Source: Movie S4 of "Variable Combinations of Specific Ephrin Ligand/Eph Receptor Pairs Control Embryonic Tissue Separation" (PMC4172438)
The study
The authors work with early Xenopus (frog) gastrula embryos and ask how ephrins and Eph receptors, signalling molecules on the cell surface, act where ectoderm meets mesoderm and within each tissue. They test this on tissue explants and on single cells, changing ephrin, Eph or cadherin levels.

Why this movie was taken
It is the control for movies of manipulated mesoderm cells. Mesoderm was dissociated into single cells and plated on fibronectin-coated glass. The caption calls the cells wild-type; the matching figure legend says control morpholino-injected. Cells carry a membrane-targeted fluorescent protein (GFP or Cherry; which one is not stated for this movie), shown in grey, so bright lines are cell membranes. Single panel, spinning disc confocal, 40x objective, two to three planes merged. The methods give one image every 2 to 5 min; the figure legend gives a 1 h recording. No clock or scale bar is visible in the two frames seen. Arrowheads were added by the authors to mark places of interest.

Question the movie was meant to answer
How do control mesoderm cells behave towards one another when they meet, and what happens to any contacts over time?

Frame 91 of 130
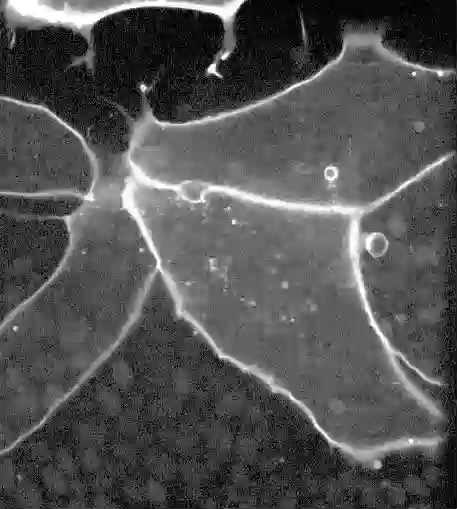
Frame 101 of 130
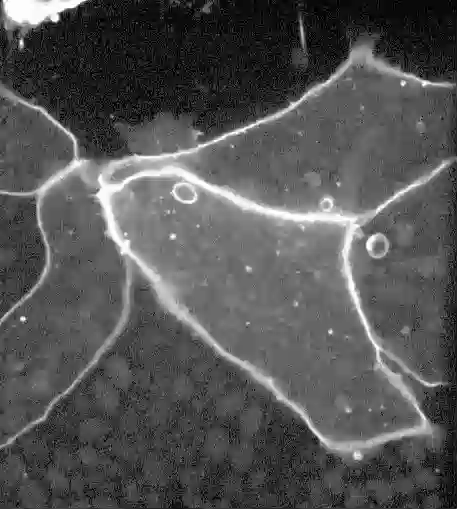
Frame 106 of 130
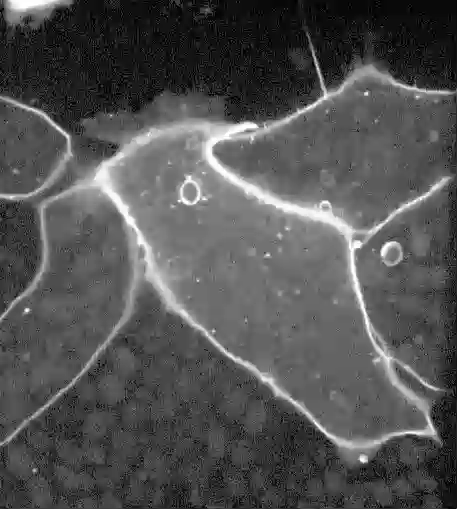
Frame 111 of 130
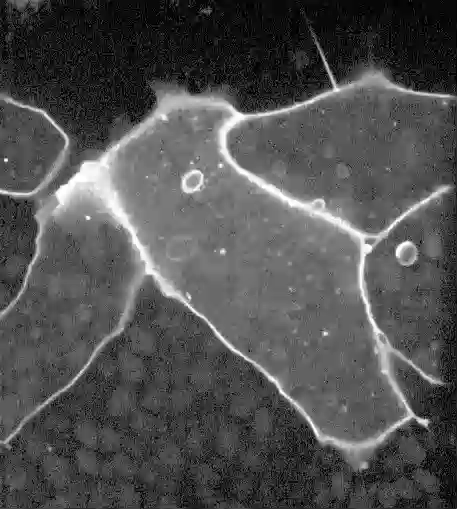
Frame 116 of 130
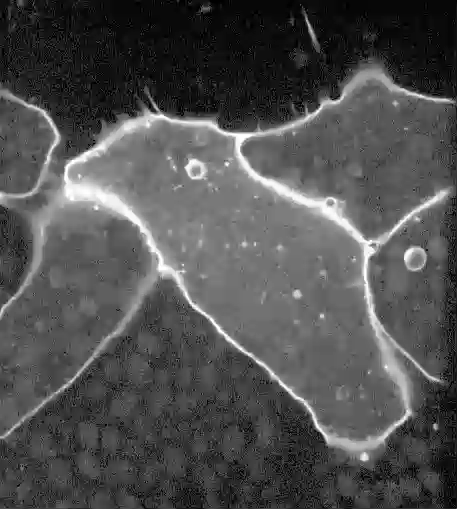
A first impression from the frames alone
The central cell may crawl beneath the upper cell and emerge on the far side before the two exchange territory. Seen: at 101 a faint ragged sheet lies beyond the upper cell's thin tongue, directly ahead of the central cell's bulging shoulder, although the tongue still separates them. At 106 the tongue has withdrawn, and the sheet is wider and lies ahead of the central cell, which fills that space by 111. Inference: the sheet may be a cryptic lamella of the central cell passing under its neighbour, so underlapping would come before displacement. The competing reading is membrane left by the upper cell, because the first sheet falls largely on that cell's former footprint. Growth of the sheet by 106 beyond that footprint favours an active lamella. Established: cryptic lamellipodia under neighbours are known in other epithelia.

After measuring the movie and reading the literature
A membrane sheet precedes one cell replacing another
Once, in a dish of frog embryo mesoderm cells, a thin membrane sheet appeared on the far side of a neighbour's arm just before another cell took over that space; whether that cell had slipped a flat foot under its neighbour could not be tested with one colour.

The test that would decide this, two colours or separate planes of the contact, cannot be run on this movie; and the event was seen once, in one of six movies looked at (this one and five others).

Dissociated frog mesoderm cells on fibronectin serve here as the control that makes stable contacts. Within that stability the central cell's shoulder takes the place of the upper cell's left-hand tongue. The first reader asked whether the central cell got there by crawling beneath the tongue.

What is seen. Each real image is held for about five frames, so the event spans four images. At 101 a ragged sheet, grey 94 on a background near 25, lies beyond the tongue, with the tongue's edge and the cell junction between it and the central cell. At 106 the tongue has pulled back and the sheet, half as large again, fringes the central cell. At 111 central-cell body fills its right part. The stage did not drift. The observation is confirmed.

Whose sheet? At 106 very probably the central cell's: the rim advanced 19 px over glass that had been empty. At 101 the case is weak. Ninety per cent of that first sheet lies where the upper cell had been, its right-hand outer edge nearly matches the old edge, and a speck at the upper cell's old filopodium stays on the glass. Movie S1 shows in two colours that retracting mesoderm can leave just such a ragged patch, 99-100% within its old footprint and not spreading. The upper cell's own membrane could therefore explain 101, with a fresh central-cell lamella following.

In favour of underlap, the tongue is brighter where the sheet faces it, by 28-34 grey levels after edge halos are removed. But one sheetless bin of the tongue gave 23, a sheetless wedge elsewhere is also bright, and the excess is under half of full addition. This is a hint, not proof.

I put underlap by the central cell at about 45% and upper-cell membrane at 101 at about 40%. What makes the tongue withdraw is untested.

Context. The paper does not report this; Figure 5D-H scores contacts and detachments. Its nearest remark is that cadherin-rich mesoderm tends to surround ectoderm, seen in S3 as red membrane at the far rim of a green cell. The nearest paper opened describes cryptic lamellipodia beneath neighbours in MDCK sheets; Xenopus mesendoderm is known to intercalate. The sequence was found in none of five other movies sampled. A mixed red-green mesoderm plating imaged at the glass every 10-20 s would settle it.

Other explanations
1. Upper cell's own membrane at 101, as residue or as its thin lamella, then a separate central-cell lamella at 106 (about 40%). For: 90% footprint overlap and the near match of the outer edge on the right; in Movie S1 a retracting mesoderm cell leaves a ragged red patch of 3,200-3,300 px, 99-100% inside its earlier footprint, after the neck signal falls from 38 to 4. Grey level equals the upper cell (94 v 94), though thickness confounds this. Against: the left outline departs from the old edge, up to about 21 px inside along the top and up to about 16 px outside at the left side; the S1 patch does not spread, whereas by 106 a sheet has spread widely. Consistent with every image. 
2. Central-cell lamella passing over the tongue (about 8%): order in depth cannot be read; the 0.2 um plane spacing is stated for S1 only. 
3. Lamella from the left, lower-left or top cell (about 5%): dark gaps separate the sheet from the left and top cells; its base faces the central cell. 
4. Drift, codec or focus artefact (about 2%): fixed features do not move; signal is 3-4 times background. Straight borders at 106 near x 224 look like compression blocks, so exact outlines are not trusted.

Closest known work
Nearest: PMC8784505 (opened, searched passages): in collectively migrating MDCK cells, protrusions beneath the cell in front, 'cryptic lamellipodia', are standard knowledge, and overlap was quantified in mCherry/EGFP mixes. Same: a protrusion under an attached neighbour. Differs: polarized epithelium, two-colour evidence; no emergence on the far side in the passages read. Left as new, if real: emergence past a neighbour followed by taking its ground, in dissociated Xenopus mesoderm, one event. PMC4172438 (source, opened): mesoderm surrounds ectoderm on cadherin overexpression; other cell pair and treatment. PMC11360141 (opened): Xenopus mesendoderm cells often rearrange and intercalate, radially and mediolaterally; tissue-level model. PMC8553573 (opened): Xenopus head mesoderm lamellipodia on fibronectin, trunk cells moving over each other; no such event found. PMC7567069 (opened): Cadherin3 and contact inhibition in Xenopus mesendoderm; no match for underlap, overlap or crawl. PMC7810754 (abstract only): basal lamellipodia of neighbours during apoptotic extrusion.

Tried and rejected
Assigning the sheet by grey level: 94 matches the upper cell, but a thin sheet cannot be compared with a thick cell. Additive brightness in the tongue: leans to underlap, but a sheetless wedge and one sheetless bin weaken it. Bright zone under the junction at 96 (about 160-230 at x 140-160): may be overlap, but vesicle and oblique membrane confound it, and it was weaker at 91. Phase correlation on the lower yolky cell gave erratic shifts up to 7 px because that cell is alive and low in contrast; fixed features used instead. The first sheet mask took in stray areas and was redone.

